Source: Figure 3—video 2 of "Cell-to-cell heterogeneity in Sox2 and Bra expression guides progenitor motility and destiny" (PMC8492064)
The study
The authors study the progenitor zone, an area at the posterior tip of the bird embryo whose cells contribute to the neural tube and the presomitic mesoderm. They examine the transcription factors Sox2 and Bra in these cells, alter their levels, and track cell movement in living quail embryos cultured outside the egg.

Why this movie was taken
It is part of the description of cell movement in embryos without altered Sox2 or Bra. Quail embryos were electroporated at about stage HH5 with two plasmids: NLS-Scarlet (red), a constitutive nuclear marker, and N1N2-eGFP-Pest (green), a Sox2 reporter driving a destabilised eGFP. Only electroporated cells can fluoresce; overlap looks yellow or orange. One panel, ventral view of the posterior region, 10x wide-field, built from in-focus pixels of 10 Z levels. The general imaging protocol takes one image every 6 min, starting around stages HH7–8; this movie's exact interval and duration are not stated. No clock, scale bar or orientation label is visible in the supplied frames.

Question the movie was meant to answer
How do labelled cells in the progenitor zone move, and does movement differ between cells with and without Sox2 reporter signal?

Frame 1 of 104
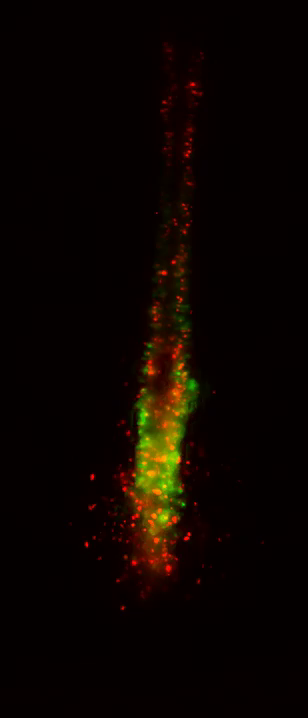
The progenitor zone at the tail end of this quail embryo is supplying cells to two tissues as the body axis lengthens. In amniote embryos, some cells here co-express Sox2, associated with neural fate, and Bra, associated with mesoderm. Cells that remain epithelial join the neural plate and tube, while others ingress, become mesenchymal and spread into the presomitic mesoderm. NLS-Scarlet marks the nuclei of electroporated cells whatever their fate. The Sox2 reporter drives a short-lived eGFP, so its signal tracks fairly recent enhancer activity, though with a lag, and is not a direct measure of Sox2 protein.

At the start, reporter activity is strongest in a compact column just anterior to the posterior tip, where many Scarlet nuclei overlap it. Further anteriorly, labelled cells form two slender rows, probably the two sides of the forming neural tube, with little eGFP, which may reflect declining enhancer activity or fewer plasmid copies. Around the posterior end, scattered nuclei flank the column with little or no reporter; they are probably mesodermal cells that have already left it. One frame cannot show movement. The question ahead is whether reporter-positive cells stay with the axis while reporter-negative cells move differently or disperse.

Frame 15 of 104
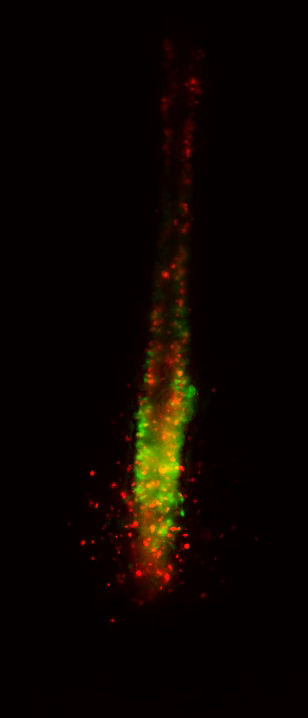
The progenitor zone is moving posteriorly while nuclei midway along the axis stay almost in place, so the tissue between them is lengthening, by about 5%, whereas the column itself stretches by only about 2%. The most anterior labelled nuclei slip slightly headward, about a quarter as far as the column moves tailward, so the anterior rows also contribute a little. Several nuclei within the reporter-positive column and at its posterior end shift tailward together and largely keep their order, as expected if these cells remain embedded in a cohesive epithelium and are carried by it.

Reporter-negative cells beside the column are less coordinated. The rearmost flanking nuclei move backward and outward, one lateral nucleus drifts further from the midline, and another stays nearly still. These are probably mesenchymal cells in the presomitic mesoderm, free to exchange neighbours, although tissue flow could also carry them. Next to the column, some Scarlet nuclei shift slightly outward, consistent with ingression, but the projected view cannot show a change of layer.

One reporter-positive cell at the column's edge rounds up and appears separated from it. Short-lived eGFP can outlast enhancer activity, so this need not be a Sox2-active cell leaving.

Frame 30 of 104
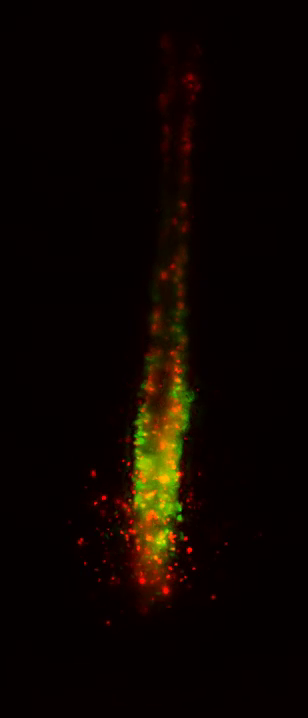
The axis keeps lengthening, and the two cell populations are moving in different ways. Reporter-positive cells in the column shift tailward together with little change in their order, while mid-axis nuclei barely move and the most anterior ones slip a little further headward. One Scarlet nucleus at the tip travels further than its neighbour, so the posterior end is less rigidly ordered than the column.

Reporter-negative cells beside the column follow individual paths. One nucleus that began near its edge moves outward and backward past a neighbour that hardly shifts. More small Scarlet nuclei now lie just outside the column on the opposite side, probably recently ingressed cells entering the presomitic mesoderm, although division, fragmentation or a change in focus could contribute.

The reporter-positive cell thought to have separated from the column remains beside it but moves tailward only about half as far, so it is slipping back along the column's flank. That suggests it is loosely attached, but it has not moved away from the axis. A few dim eGFP-positive cells on the opposite flank could be leavers with residual reporter, but their origin is unclear; as a group they are carried tailward at least as far as the column.

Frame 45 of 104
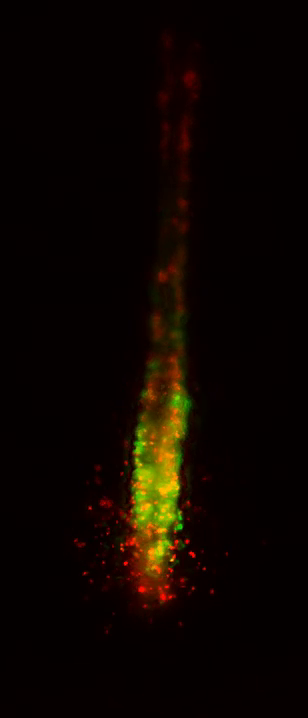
The column is still being carried tailward as the axis elongates, and now it is clearly sliding past the cells beside it. The brightest reporter-positive cells, the separate eGFP-rich patch behind them and the Scarlet nuclei at the tip advance by broadly similar amounts. Mid-axis nuclei stay put and the most anterior ones move slightly headward. The tissue between mid-axis and column therefore lengthens, again by about 5%, while the column's own length hardly changes. The added length thus arises mainly ahead of the column, and the equal advance behind it suggests mechanically coupled tissue rather than independent migration.

Many reporter-negative nuclei to either side lag: some barely move, one drifts slightly outward, and a far lateral one stalls. Falling behind the advancing zone would leave such cells in the presomitic mesoderm without their needing to migrate forward. One bright Scarlet nucleus at the zone's dim edge leaves more actively, moving about two nuclear widths outward into the flank as it is carried back, as a newly ingressing mesodermal cell might.

Order is not perfect inside the zone: Scarlet nuclei between the column and patch spread apart, suggesting local mixing, and eGFP there rises by about a fifth, so enhancer activity is strengthening or reporter-positive cells are moving in. The rounded reporter-positive cell nearly keeps pace over this interval, as do dim eGFP-positive cells nearby.

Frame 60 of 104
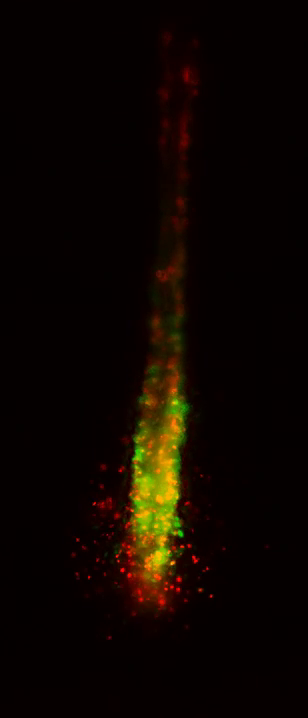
The axis lengthens by the same mode as before, but the column's advance is about a quarter slower than in the previous interval. Column, rounded reporter-positive cell and posterior eGFP-rich patch move tailward by nearly equal amounts, while mid-axis nuclei hold position and the most anterior ones continue to slip headward. That steady spacing again fits an epithelium carried as a coupled sheet. The Scarlet nuclei between column and patch rearrange, so local mixing there continues, and eGFP in this region strengthens further while Scarlet changes little. The reporter-positive domain is becoming more continuous.

Among reporter-negative cells, behaviour varies with position. A far-flanking cluster hardly shifts and is overtaken by the column, whereas a bright nucleus near the patch follows tailward more slowly, moving slightly outward. Nearby mesoderm is therefore probably partly dragged along as well as moving by itself.

The rounded reporter-positive cell becomes more tapered and oblique but stays at the column's edge, so it still has not clearly left. A better candidate is a cell with both markers beside the patch, which advances only about half as far; it may be loosening from the epithelium with residual eGFP, although its layer cannot be judged.

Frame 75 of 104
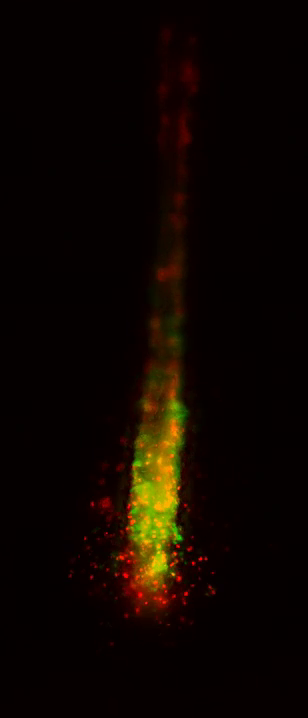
The axis is still elongating by the same coupled movement, but the column has slowed to roughly two-thirds of its starting pace. Bright reporter-positive cells in the column and the posterior patch travel tailward by broadly similar amounts, while mid-axis nuclei and the far-flanking cluster stay nearly still. The tapered reporter-positive cell remains at the column's edge but advances only about half as far as the column, which is gradually passing it. Between column and patch, eGFP strengthens again with almost no change in Scarlet, so the two reporter-positive regions are joining.

Reporter-negative neighbours again divide by behaviour. Some nuclei beside the patch follow it tailward and slightly outward, while others barely advance and are overtaken. Slightly more Scarlet nuclei are visible on one flank, which continued ingression could explain, although focus could reveal cells already there.

The double-labelled cell beside the patch no longer lags: it moves tailward at least as far as the patch and appears stretched obliquely, perhaps by loosening or shear at the tissue edge. On the opposite side, a nucleus that lay within the column's eGFP-bright edge now emerges just outside it. The eGFP over it falls by half while its Scarlet persists, consistent with a cell leaving, although it is also losing overlapping glow from the column. Dim eGFP-positive cells on that flank remain and are carried tailward, with no measurable fading.

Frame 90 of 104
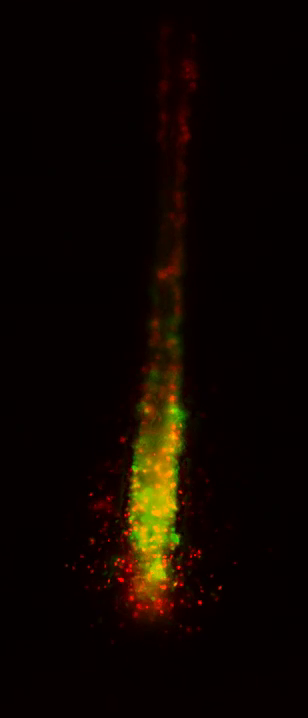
The axis elongates only modestly here: the column advances a little over half as far as it did at the start, yet its coupling to the tissue behind it holds. The posterior eGFP-rich patch and nuclei at its level move tailward about as far as the column or only slightly further, and nuclei behind the column do not draw apart along the axis. They do rearrange more than those inside the column, which keep their order. The column is therefore probably the more cohesive epithelium, and the region behind it more fluid.

Reporter-negative cells continue to move individually. Some nuclei around the tip move outward and backward, whereas a small group on one flank makes no tailward progress, even drifting slightly headward, and is left beside the axis as the patch passes it. The far-flanking cluster barely moves.

The tapered reporter-positive cell and a second one just ahead of it draw together into a single broad, rounded profile at the column's edge. The apparent rounding may therefore be two cells converging, and neither has left. The double-labelled cell beside the patch moves tailward somewhat further than the patch, so it is not being left behind. The nucleus that emerged on the opposite side stays just outside the column's edge, close beside it, and keeps faint eGFP. Dim eGFP-positive cells further out on that flank persist and travel with the zone; they may be recent leavers carrying residual eGFP.

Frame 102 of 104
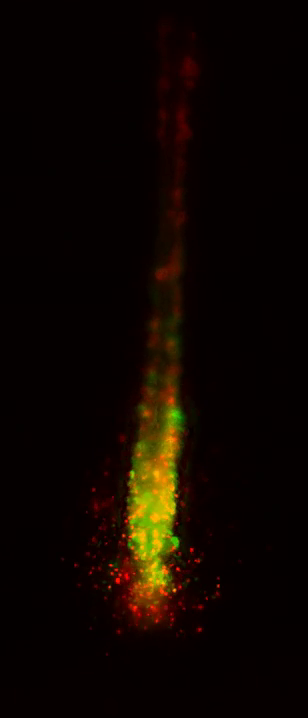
The axis advances only a little over this short interval, by the same mechanism. The reporter-positive column and the rounded profile at its edge shift slightly tailward, with the edge cells again lagging, while mid-axis nuclei hold position. The posterior patch moves by about the same amount as the column. The column's rear end is more sharply tapered where it meets the patch, and Scarlet nuclei lie along the patch's edge there. This probably reflects local rearrangement or cells loosening from the epithelium, though focus also changes.

Reporter-negative cells still behave individually: a bright nucleus beside the patch stays nearly still, members of the flanking group now drift tailward and spread apart, and one nucleus behind the tip moves tailward further than the column. The double-labelled cell keeps up with the patch. The nucleus that emerged beside the column remains just outside it with weak eGFP.

Overall, reporter-positive cells mostly stay together with the elongating axis, whereas reporter-negative neighbours move outward or fall behind. A few nuclei could be followed out of the zone's edge, but out-of-focus glow from the column hides how much reporter each carried beforehand, so loss of enhancer activity during departure is not established.

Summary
The progenitor zone is carried tailward as the axis elongates, while cells leave its edges for what is probably presomitic mesoderm. No clock is visible. Each image is held for about three frames, so the movie contains 35 distinct images: about 3.4 h at 6 min per image, the pace shown by the clock in a companion movie. At frame 1, reporter-positive cells form a compact column with a separate eGFP patch behind it and Scarlet-only nuclei around the posterior end. Column and patch move tailward throughout, fastest in frames 1–45 and at a little over half that rate by frames 75–102. The column largely keeps its cell order; nuclei behind it rearrange more. Between frames 15 and 75, eGFP between column and patch rises by about 70% while Scarlet there rises about 25%, joining the two reporter-positive regions through stronger enhancer activity or arrival of reporter-positive cells. Flank nuclei become more numerous, but not further from the midline.

Mid-axis nuclei stay nearly fixed and the anterior rows move headward by over a third of the column's tailward displacement. Tailward displacement increases from mid-axis to column, then levels off toward the tip. Most lengthening is therefore ahead of the column, not at the tip. Ingression is probable, but the projection cannot show it.

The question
Partly answered. In tracked nuclei, those in the reporter-positive column move tailward about twice as fast as those in the flanks, on straighter paths (net-to-path ratio about 0.94 versus 0.78), with almost no outward drift. Flank nuclei mostly drift outward and are overtaken. The difference is confounded with position and probably tissue layer: reporter-poor nuclei on the midline near the tip move tailward as fast and nearly as straight as column nuclei, and Scarlet-only nuclei in the anterior rows remain ordered. Lack of reporter signal does not by itself predict dispersal. Much of the column's speed is shared tissue flow, so it does not measure a cell's own motility. A few nuclei emerge from the zone's edge into the flank (frames 21–54 and 54–102), but column glow prevents a clean reading of their reporter loss. Causation by Sox2 cannot be inferred.

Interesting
1. The axis stretches by about a third between the mid-axis nuclei and the front of the column, but little within the column, and nuclei behind it do not draw apart along the axis. The column may be pushed back by neural tissue extending ahead of it, pulled from behind, or both. In chick embryos, expanding posterior mesoderm is thought to squeeze the axial tissues, which promotes their elongation (PMC11466625). Confidence is moderate to high for the pattern, low for the force. Laser cuts ahead of and behind the column would test it.

2. The anterior rows stay reporter-poor even relative to Scarlet, although neural tube cells elsewhere express Sox2. N1 and N2 are the first of about 30 neural Sox2 enhancers to act, and mice lacking N1 still express Sox2 in the neural tube later, presumably through others (PMC10968745). Cells leaving the zone may make this switch. Confidence is moderate, given two separate plasmids and poorer anterior focus. Sox2 staining alongside separate N1 and N2 reporters would test it.

3. Dim eGFP-positive cells lie outside the column on one flank from about frame 15 onward and are carried tailward almost as far as the column, rather than being left behind. In chick, some mesodermal cells carry N1 label, although N1 is normally repressed after ingression (PMC10968745), so these could be recent leavers with residual eGFP; some small bright spots could be dying cells. Confidence is low. Photoconverting column cells, followed by confocal tracking and staining for Sox2, Bra, Tbx6 and cleaved caspase-3, would distinguish these.

